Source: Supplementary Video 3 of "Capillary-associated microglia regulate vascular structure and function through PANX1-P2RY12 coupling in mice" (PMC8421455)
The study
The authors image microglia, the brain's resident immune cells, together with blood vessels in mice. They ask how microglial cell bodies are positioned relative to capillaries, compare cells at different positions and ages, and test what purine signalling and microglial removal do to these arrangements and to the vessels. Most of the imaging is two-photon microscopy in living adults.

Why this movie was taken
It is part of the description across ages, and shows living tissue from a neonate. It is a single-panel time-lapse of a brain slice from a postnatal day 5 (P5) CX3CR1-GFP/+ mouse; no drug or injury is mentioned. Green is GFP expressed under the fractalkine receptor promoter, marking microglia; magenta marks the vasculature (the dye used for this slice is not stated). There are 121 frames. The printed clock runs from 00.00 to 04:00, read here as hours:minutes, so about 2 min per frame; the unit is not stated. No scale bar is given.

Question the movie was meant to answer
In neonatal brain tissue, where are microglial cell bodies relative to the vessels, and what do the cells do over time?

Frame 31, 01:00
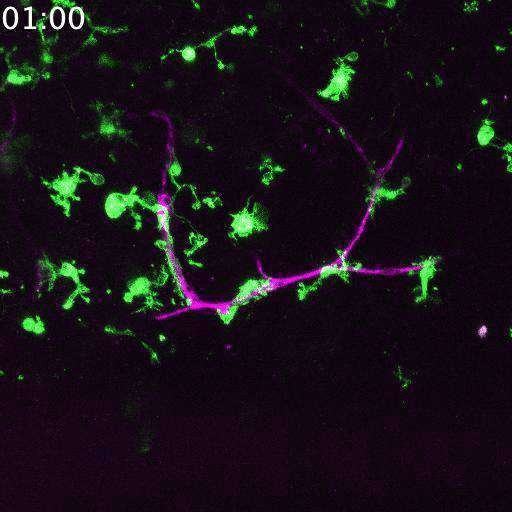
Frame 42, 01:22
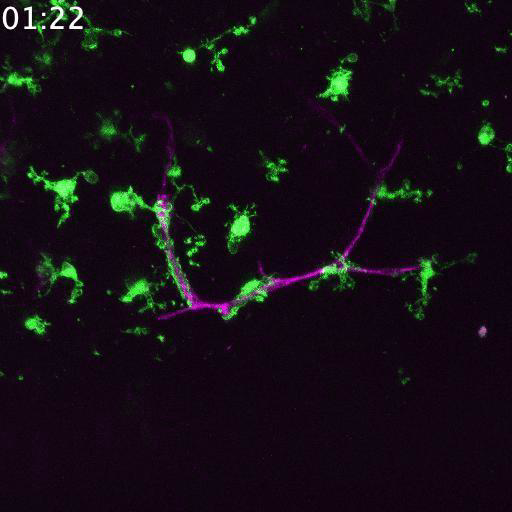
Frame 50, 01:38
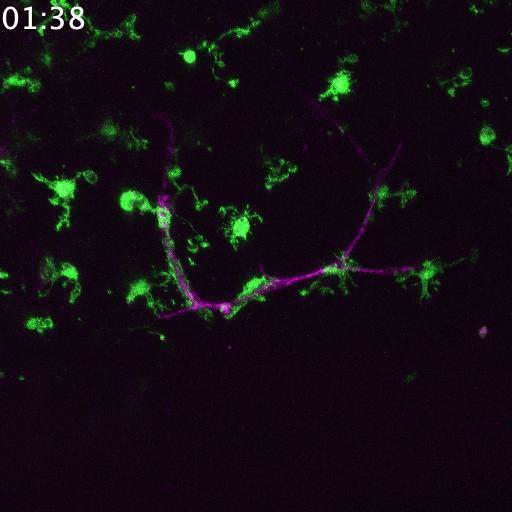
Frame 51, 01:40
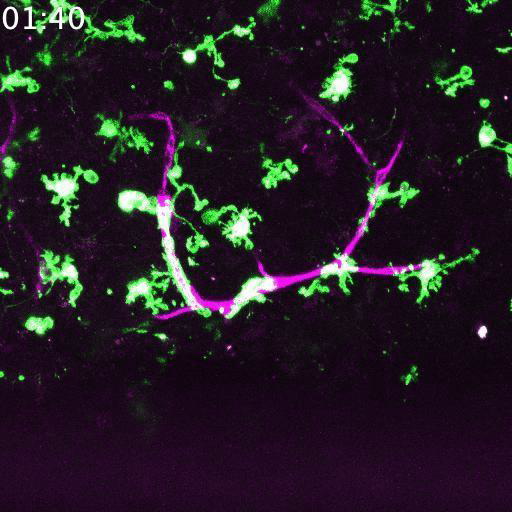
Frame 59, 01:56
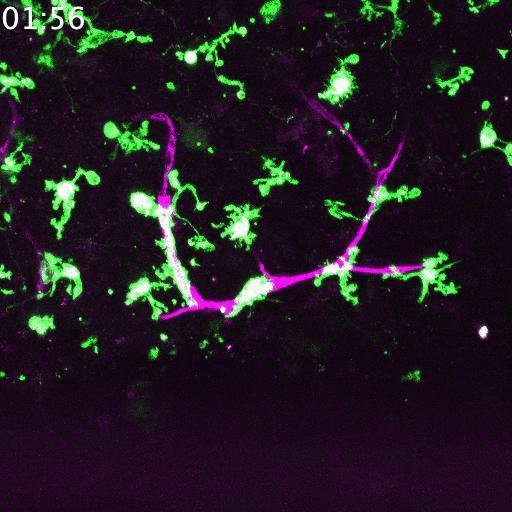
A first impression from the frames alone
One ring-shaped process tip persists for about three hours while other processes turn over in minutes. Seen: from about 00:48 this cell holds a ring with a dim centre on a short stalk, in nearly the same place and at similar size to 04:00, while its other branches and the bulbs of the isolated middle cell change within minutes. Established: microglia in young brain can engulf apoptotic cells with terminal pouches on a stalk. Inference: the ring may be a phagocytic pouch holding an unlabelled corpse, so bulb-ended processes may be of two kinds, short-lived probes and long-lived cargo holders.

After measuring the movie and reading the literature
Two microglia keep stalked pouches for hours
In one slice of newborn mouse brain, two immune cells each keep a rounded tip on a short stalk for the whole four-hour movie, one of them a clear ring that outlasts the cell's other branches, but nothing in the movie shows what, if anything, is inside.

Nothing in this movie tests what the ring contains: there is no cargo dye, acidity reporter or single plane, and the lifetimes of all tips were not counted. What can be said is about persistence.

Microglia in the newborn brain clear dying cells, often by closing a branch tip round the target. The first reader noticed one ring-shaped tip that seemed to outlast its surroundings. It does. The swollen tip is present at frame 1 with fine twigs on it, loses them by about frame 28, and stays a smooth stalked ring to the end: at least four hours, cut off at both ends. It moves about 9 px toward its soma in frames 28-40, then hardly moves. Its outline overlaps itself by 0.74 after 90 min against 0.34 for the same cell's other branches, though the measure favours a compact, re-centred object and some branch pixels also lasted long. It lies on the side facing the capillary, not away from it.

A second cell, near the top right, holds a stalked round tip in every frame. That makes two tips on two cells in one slice. The second has a weaker dim centre and looks nearly solid in frames 51-85, and its turnover was not compared with its branches. One short-lived bulb was seen by eye on the middle cell. This does not establish two kinds of bulb.

Bleaching, a gain step and a one-frame jump are present, but the ring is sharpest in unsaturated frames. Ratio measures also read low on some controls, so the ring rests on the images as well.

A phagocytic pouch is the best guess, at about 60%. A vacuole in a stressed tip fits almost as well: diameters shrink by under a tenth, and the early dimming partly reverses, so digestion is not shown.

The paper uses this slice to show capillary-associated microglia at P5. Supplementary Fig. 4c shows both tips, unmarked; passages found do not describe their persistence.

The nearest known work is in zebrafish, where phagosome-bearing protrusions form and clearance averages 251 min. Elsewhere in fish, branch-tip phagosomes are carried to the soma. Mouse hippocampal clearance is estimated at 1.2-1.5 h, or 6.3 h after kainate; retracting cups in adult cord slices last minutes. What is left as new is small: two distal tips held at least four hours in one neonatal mouse slice, contents unknown.

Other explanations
(1) Vacuole or swollen dystrophic tip from slicing or light exposure, no cargo: fits the dim centre, stability and lack of digestion; against, the cell stays motile and the tip bears twigs early. About 22%; not separable here. (2) Process round a living unlabelled cell, or an unclosed cup: fits persistence and size; against, it moves about 9 px with its stalk in frames 28-40. About 12%. (3) Bent or looped process in projection: against, smooth closed outline for about 185 min; not excluded without single planes. About 5%. (4) Display, bleaching, saturation or duplicated frames as the source: against, the ring is clearest in unsaturated frames and spans the gain step; only the doubling at frame 105 is an artefact. About 1%.

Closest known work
NEAREST: PMC4553390 (passages opened), zebrafish spinal cord: bulbous protrusions tipped with phagocytic cups, a 10 um phagosome-like structure, clearance averaging 251 min (n=4), neighbours inspecting without interfering. Same: shape, hours-long course. Differs: fish, laser-killed neurons, labelled cargo, whole-cell stay rather than a tip's lifetime. Left as new: only the at-least-4 h persistence of 2 distal tips in one neonatal mouse slice, contents unknown. PMC9674339 (passages opened), zebrafish: phagosomes form at branch tips and are transported to the soma; aborted cups release. Here the first tip moved about 9 px and stayed distal. PMC4881984 (passages opened), mouse hippocampus: pouches around apoptotic cells, clearance estimated at 1.2-1.5 h, 6.3 h after kainate. PMC7250868 (passages opened), adult mouse cord slices: retracting cups lasting on average 5.6-8.5 min. PMC7044727 (passages opened): pouch definition only. PMC3977558 (opened): nothing useful returned.

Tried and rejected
First crop missed the ring. The first ratio measure was noisy; a minimum-centre ratio read low on a soma and on debris; a radial-profile ratio still read low on two poorly centred controls, so ring identity rests on images plus profile. A ring detector gave 6,503 detections and 1,462 tracks and ranked debris first; it only supplied candidates. One detector run returned nothing. Brightness relative to the soma was dropped because the soma is near saturation. Capillary width as a ruler was dropped. Not run: turnover of the second tip against its branches, a compact non-ring control for turnover, and lifetimes of all tips.

